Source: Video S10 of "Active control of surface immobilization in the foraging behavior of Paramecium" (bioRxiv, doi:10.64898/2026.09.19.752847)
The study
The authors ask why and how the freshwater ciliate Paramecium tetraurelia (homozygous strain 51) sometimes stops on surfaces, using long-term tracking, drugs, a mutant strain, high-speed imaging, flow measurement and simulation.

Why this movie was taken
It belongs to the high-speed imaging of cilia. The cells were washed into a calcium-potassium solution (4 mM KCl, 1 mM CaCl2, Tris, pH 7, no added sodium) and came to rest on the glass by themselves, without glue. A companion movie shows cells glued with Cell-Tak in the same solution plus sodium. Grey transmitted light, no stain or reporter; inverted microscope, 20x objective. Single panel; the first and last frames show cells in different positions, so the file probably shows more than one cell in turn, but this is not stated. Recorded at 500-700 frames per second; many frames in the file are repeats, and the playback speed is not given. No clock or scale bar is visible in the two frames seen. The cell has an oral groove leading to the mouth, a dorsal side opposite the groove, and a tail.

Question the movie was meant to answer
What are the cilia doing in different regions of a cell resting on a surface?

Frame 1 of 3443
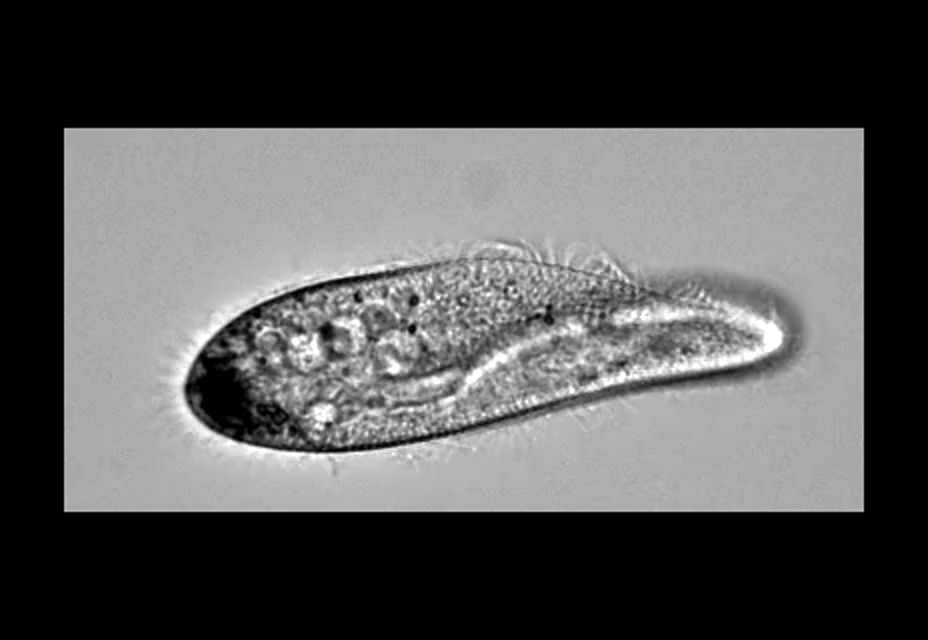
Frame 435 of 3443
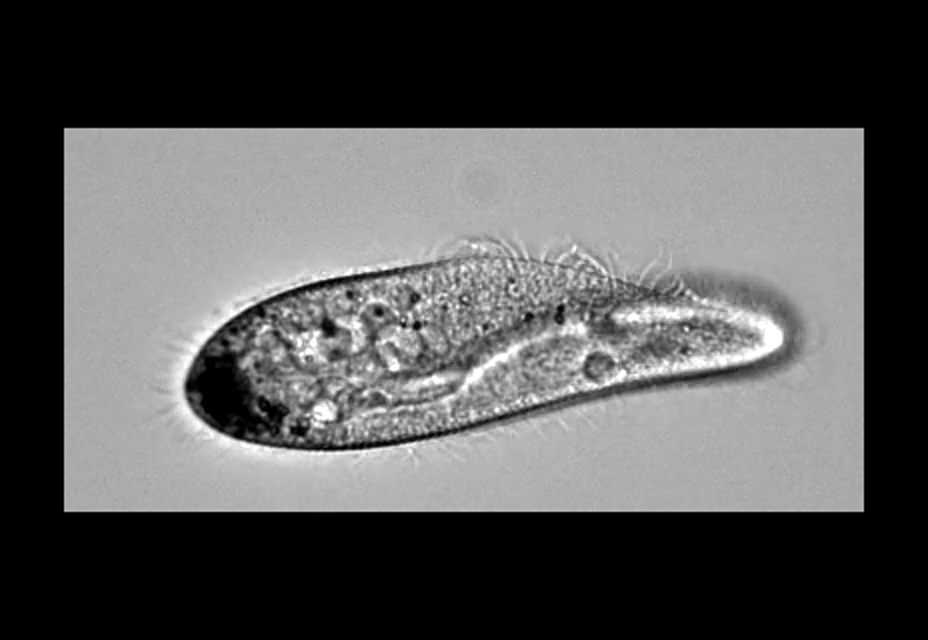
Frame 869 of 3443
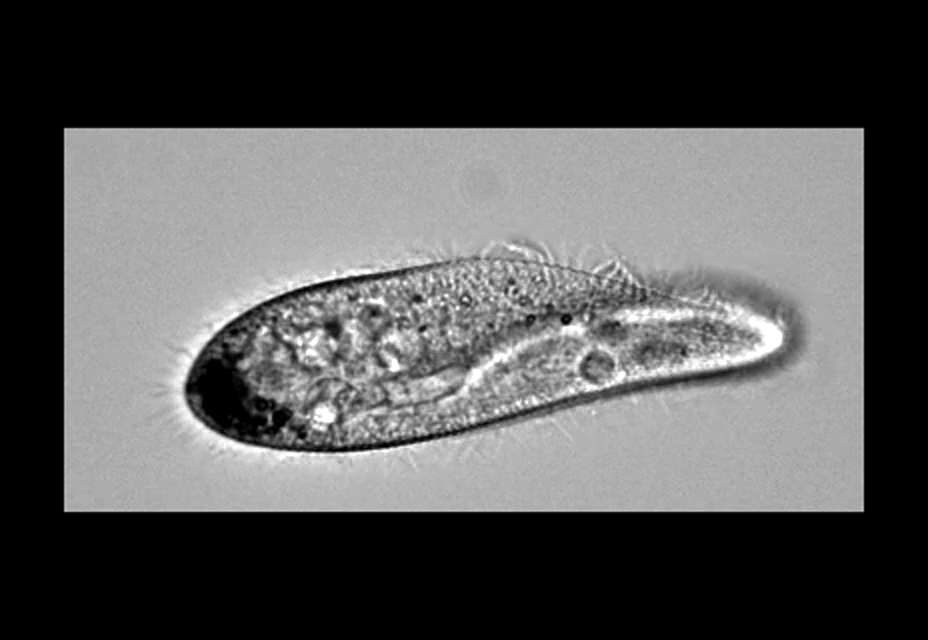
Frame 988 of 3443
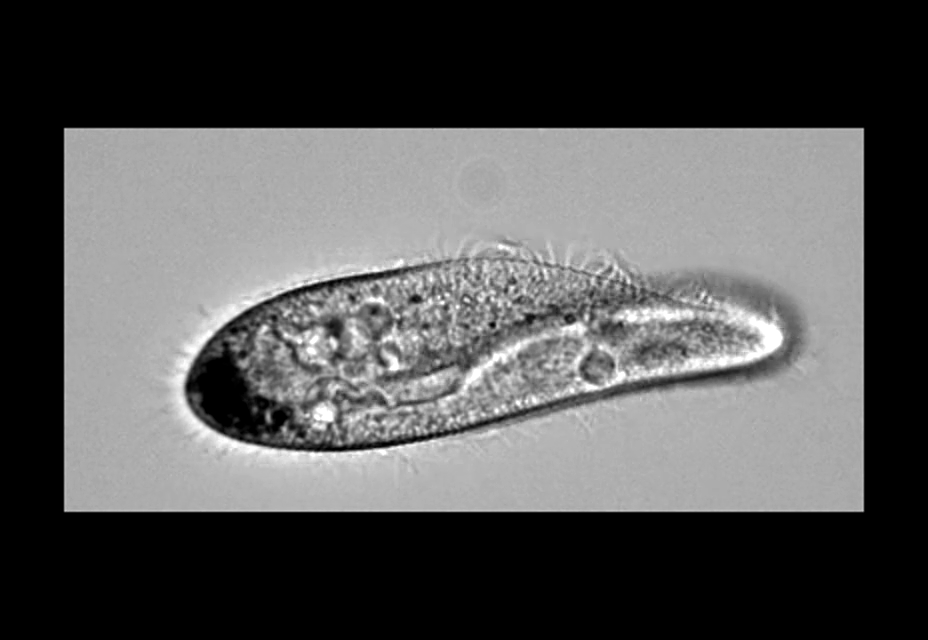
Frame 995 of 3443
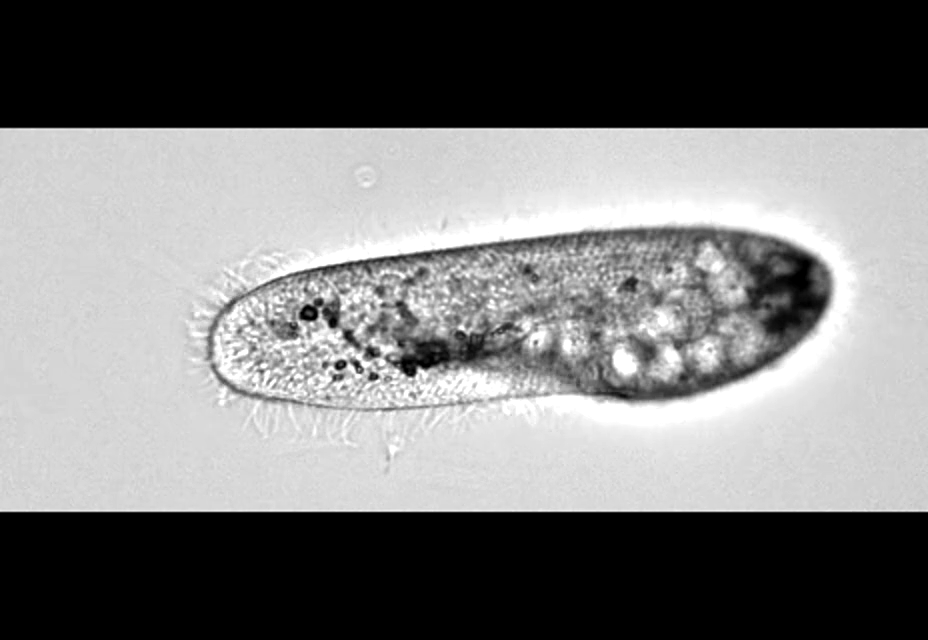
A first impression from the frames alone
Groove and buccal cilia keep different rhythms, and their order reverses between cells. Seen in frames and notes: the groove field and buccal cavity repeat at about 17 and 24 file frames in cell one, 27 and 20 in cell two, and 31 and 21 in cell three. The groove is the quicker field in the first cell and the slower one in the next two, while the buccal repeat varies much less between cells. A ratio within one cell does not depend on playback speed, so differing camera rates alone cannot explain the reversal. Established knowledge: both fields share one nearly isopotential cell and its membrane voltage. Inference: the groove cilia may be tuned by something local, such as load, nearness to glass or ciliary type, while the buccal pacing is steadier. Aliasing from repeated frames or sparse sampling remains the main risk.

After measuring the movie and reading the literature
The reversed cilia rhythms are a sampling artefact
The apparent swap between which cilia beat faster, groove or mouth, most likely comes from sampling a very fast movement too sparsely; the paper's own full-speed maps show mouth cilia beating faster than groove cilia in 4 of 4 resting cells.

The decisive test, full-rate spectra of this movie, could not be run: only one frame in six was decoded. What follows rests on folded lines and on the paper's own full-rate maps.

A resting Paramecium keeps several ciliary fields going at once. The reader saw groove and mouth repeat at different intervals, the groove quicker in cell one and the mouth quicker in cells two and three. The intervals are there in 3 of 3 cells: 16.7/24.0, 26.6/20 and 30.9/20.4 file frames, as narrow lines with coherent phase patterns in each field. A fourth cell gives 32.9/16.5.

They are probably not beat periods. Harmonics of cell one's groove are folded, so the series is too sparse for this motion. Scanning possible time bases against the printed 50 and 71 Hz of cell three and the 77 Hz mouth of a glued cell gives one good rate, 41.7 samples per second (next best error twenty times larger; 0.2% of random triples do as well). Read on the branch nearest the published values, groove cilia beat at 57, 51, 50, 49 Hz and mouth cilia at 73, 71, 71, 68 Hz, mouth faster in 4 of 4. Three of these cells were not used in the fit. The groove exceeds one cycle per sample and the mouth falls short of two, so speeding up shifts the two apparent rates in opposite directions, and cell one, fastest in both, crosses over.

The movie alone does not force that reading. At the same rate cell one could be groove 68, mouth 52 Hz, and cell three alone would accept 247 samples per second. Against a reversal, cell one's groove wave runs as in cells two and four. Mouth wave directions were inconclusive.

In Video S11, the glued cell with printed numbers has its groove at 0.0126 cycles per sample, 42.2 Hz against 42 printed, a check not used in the fit. Two more groove lines give 43 and 45 Hz. A mouth-and-groove pair was secure in only 1 of 5 S11 cells.

The order is settled by Fig. S3: mouth faster than groove in 4 of 4 resting cells, including the one in cell one's pose. That match by pose, and the time base, are inferences, and I had seen the figures before fitting.

So two rhythms in one cell are real and already reported; the reversal is very likely a sampling artefact. Why the fields differ is untested here. One leftover, a deep mouth spot with its own line in 1 of 4 resting cells, would need full-rate data.

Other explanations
(a) True reversal in cell 1 (about 2%). For: at 41.68/s cell 1 can be read as groove 68.4, mouth 52.1 Hz. Against: the matching full-rate map shows the mouth faster, and cell 1's groove wave is not reversed relative to cells 2 and 4. 
(b) No folding of the fundamentals, sampling near 247/s (about 3%). For: fits cell 3's two lines nearly as well (rms 0.007), and groove wave directions do not exclude it. Against: within the loose bands no rate in that range fits cell 1 or 4, and it misses the S11 mouth. A different step per cell was allowed in that test. 
(c) Different camera rates alone: cannot reorder unfolded lines within one cell; the reader's argument holds only without folding. 
(d) Local tuning by load, glass or ciliary type: untested here, and no reversal remains for it to explain. 
(e) Compression pattern: lines near 0.1225-0.1275 recur in 3 of 5 S11 cells, possibly a file pattern (inference); none of the lines used lies there.

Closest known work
Nearest: the source preprint 10.64898/2026.09.19.752847 (opened), same cells, mouth about 71 and groove about 52 Hz, no reversal. PMC9178357 (opened, passages): down-sampled high-speed movies of mouse airway and ependymal cilia give wrong beat frequencies and 3-4 samples per beat are advised; same kind of error, but no reordering of two fields. PMC8964087 (opened, passages): Paramecium review; resting potential controls beat frequency; no mouth-versus-groove frequencies in the passages returned. PMC9946239 and PMC7017328: search openings only, not opened. Nothing biological is left as new in the claim.

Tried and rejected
Lines at face value (contradicted by Fig. S3). Mirroring cell 1's groove line (wave direction matches cells 2 and 4; cell 3 lies in mirror pose and its axial component is near zero, so it does not help). Wave direction in the mouth to settle the branch: inconclusive, near zero in 2 of 4 cells, and the first and smoothed estimates disagree. Finding repeats between kept frames (viewer snaps). Cell 4's mouth line 0.3644 equals twice its groove line, so 68.2 Hz is insecure; its broader lines at 0.27-0.30 would give 71-72 Hz. S11 lines near 0.021 lie at the low-frequency limit of a check and may be drift; only those mapped to the groove (0.0126 in cell 5, 0.0339 in cell 2, 0.089 in cell 4) are used.

